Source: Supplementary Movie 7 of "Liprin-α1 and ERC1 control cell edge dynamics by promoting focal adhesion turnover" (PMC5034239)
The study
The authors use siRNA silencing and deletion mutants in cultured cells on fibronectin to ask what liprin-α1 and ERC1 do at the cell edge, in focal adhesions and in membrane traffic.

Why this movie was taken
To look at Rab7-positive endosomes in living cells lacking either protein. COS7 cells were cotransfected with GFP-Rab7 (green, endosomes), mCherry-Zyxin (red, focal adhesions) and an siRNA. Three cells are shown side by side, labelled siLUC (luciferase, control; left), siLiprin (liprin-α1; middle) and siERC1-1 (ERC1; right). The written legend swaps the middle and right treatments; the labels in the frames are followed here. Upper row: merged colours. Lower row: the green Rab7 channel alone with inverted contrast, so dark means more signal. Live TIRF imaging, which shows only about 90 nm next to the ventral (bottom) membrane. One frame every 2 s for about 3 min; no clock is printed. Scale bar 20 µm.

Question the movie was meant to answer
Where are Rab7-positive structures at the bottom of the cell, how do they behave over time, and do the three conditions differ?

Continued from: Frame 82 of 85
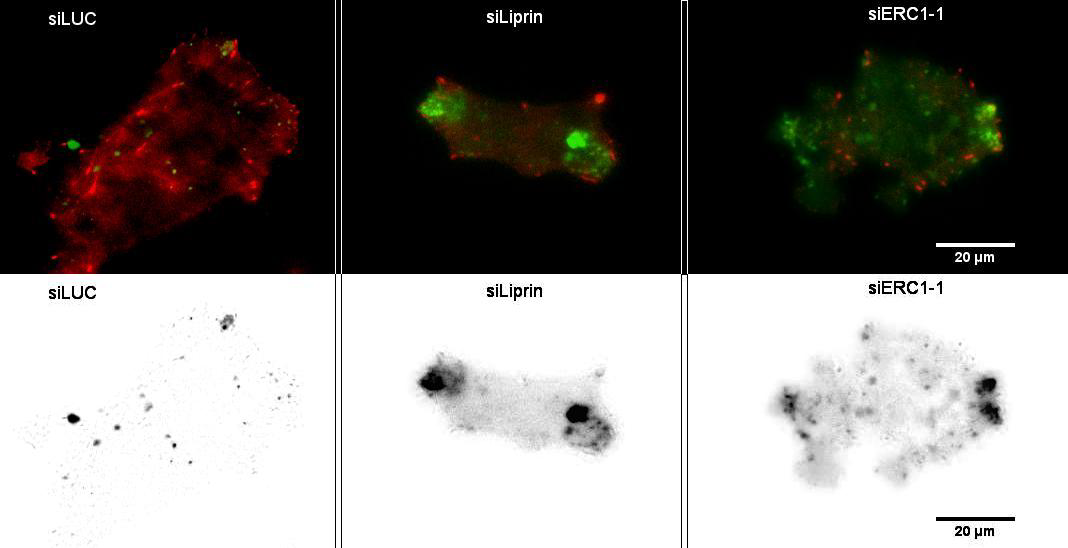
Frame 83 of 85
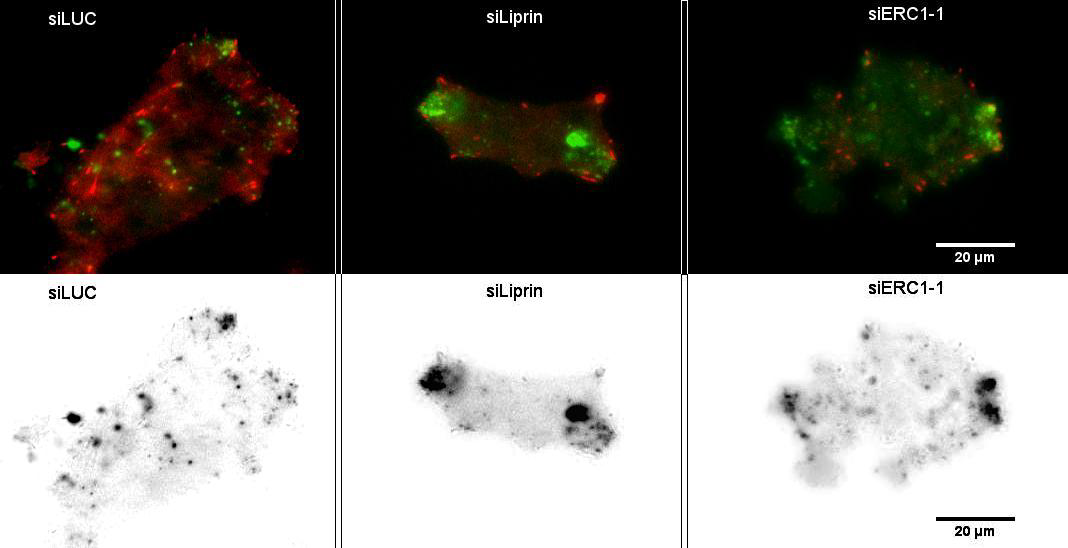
The control cell's late endosomes were at the ventral membrane all along. Rab7 signal returns within 2 s to puncta and diffuse background together, and the endosomes that stayed visible during the dip, including the central file, the marginal cluster and the large marginal endosome, have not moved. A whole population could hardly descend, or reload Rab7, so synchronously and in place, so this confirms that the drop came from the recording and not from the cell. Zyxin stays level in adhesions and cytoplasm through both the dip and the recovery, which also rules out a change in how closely the cell sits on its substrate.

With the signal restored, the lobed group is a compact endosome joined to a curved, diffuse body, and many small endosomes are again visible among the adhesions of the far edge. The control therefore has numerous peripheral endosomes, but they remain mostly separate.

The depleted cells keep their dense clusters. The mass at one liprin-α1-depleted end looks slightly more mottled, consistent with packed separate organelles, and neither cell shows inward release.

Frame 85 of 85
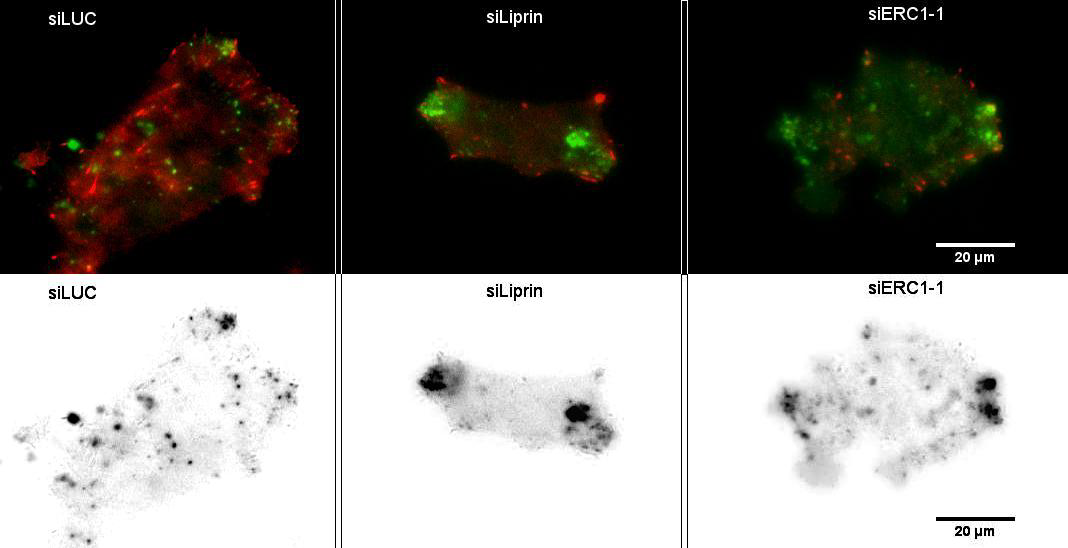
The liprin-α1-depleted cell's largest Rab7 mass is again repacking rather than dispersing. Its rounded outline becomes notched within 2 s and clearly lobed by 4 s, with a small punctum now distinct at its inner margin. This repeated loosening again favours a crowd of docked late endosomes over one fused body. The cluster at the opposite end keeps its place, but the group at the tip beyond the mass is much fainter than at the start, while the diffuse Rab7 of the same cell has not faded. Some tip endosomes have therefore lifted or left, without a visible path. The ERC1-depleted band remains two dense masses.

In the control cell, the compact member of the lobed group blurs in place, probably lifting slightly, while the central file holds still and overall Rab7 stays level.

Across about 3 min, control endosomes stay mostly separate, whereas both depleted cells keep dense clusters near stable zyxin adhesions. That would fit a role for liprin-α1 and ERC1 in limiting clustering, possibly through endosome transport or release, but one cell per condition cannot establish the effect or its mechanism.

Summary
Rab7 marks late endosomes, which in other cells shuttle on microtubules. TIRF shows only those docked at, or passing close to, the ventral membrane.

Throughout 0–168 s, control endosomes stayed mostly separate and scattered, including among edge adhesions. Several brightened or faded in place within seconds, probably moving in height. A few moved sideways: a small one ran about 2.7 µm into a larger neighbour (32–38 s), and one file endosome shuttled about 1.6 µm out and back (82–96 s), then ran about 5 µm in 6 s at up to 1.1 µm/s (118–124 s). A marginal group tightened by about 118 s, so local gathering also occurs in the control cell.

The liprin-α1-depleted cell kept dense clusters toward its two adhesive ends from the start. One mass compacted (52 s), loosened (74 s), rounded up (140 s) and became lobed again (168 s), while the group at the tip beyond it lost more than half its bright Rab7 area. The ERC1-depleted cell kept its edge band, whose upper mass stood apart early and whose lower part rounded up by 96 s and later loosened, and a smaller opposite group.

Neither depleted cell showed endosomes streaming inward, and zyxin adhesions largely held position. The control cell's lasting zyxin step at 24 s and single-frame Rab7 drop at 162 s affected only that recording and came from the recording or display, not the biology.

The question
Partly. Ventral Rab7 endosomes are scattered singly in the control, packed toward both ends after liprin-α1 silencing, and concentrated along one edge after ERC1 silencing (frames 1, 13, 49, 81 and 85). The clear difference is in clumping: the largest continuous Rab7 patch covers about 10–13 µm² in the control but roughly 60–90 µm² in the depleted cells. Distance from the edge differs little (median about 5 µm in control and liprin-α1-depleted cells, 4 µm in the ERC1-depleted one). The dynamics are less clear: control endosomes visibly come and go, while depleted clusters rearrange internally but stay in place (frames 27, 38, 49, 71, 85). Crowding and the saturated display could hide exchange. The clusters exist at the first frame, so their formation is unseen, and TIRF misses deeper endosomes. In another movie of the study, a COS7 cell not described as silenced and expressing tagged ERC1 also holds Rab7 patches along its adhesive edge, so peripheral grouping alone is not a sign of depletion. With one cell per condition, very different cell shapes, treatments swapped between legend and labels, and no rescue, neither the effect nor its mechanism is established.

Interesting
1. The liprin-α1-depleted mass repeatedly compacts and becomes lobed (52, 74, 140, 168 s). It may be many docked endosomes held loosely together rather than fused. Moderately sure, because the core of the mass is saturated and only its outline can be followed. Super-resolution or correlative electron microscopy would resolve the bodies, and photoactivatable GFP-Rab7 would show mixing and escape.

2. Control endosomes fade and return at nearly fixed positions (30–74 s), as if tethered while moving in height, yet one makes a fast, directed run (118–124 s). They may alternate between docking and motor-driven transport. Moderately sure; focus fluctuation is unlikely where neighbours change independently. Simultaneous TIRF and widefield or lattice light-sheet imaging would measure height, and depolymerising microtubules would test both the runs and the tethering.

3. Dense clusters in both depleted cells lie close to zyxin adhesions that persist for 168 s, and in the control cell fine Rab7 lines follow long adhesions. Endosomes could be captured near adhesions, or both could independently favour cell edges; the lines could be zyxin light in the Rab7 channel. Low confidence in a causal link. Imaging microtubules with integrin cargo, or releasing adhesions acutely, would test whether clusters depend on them; a zyxin-only control would test the lines, and identical micropatterns would control for shape.

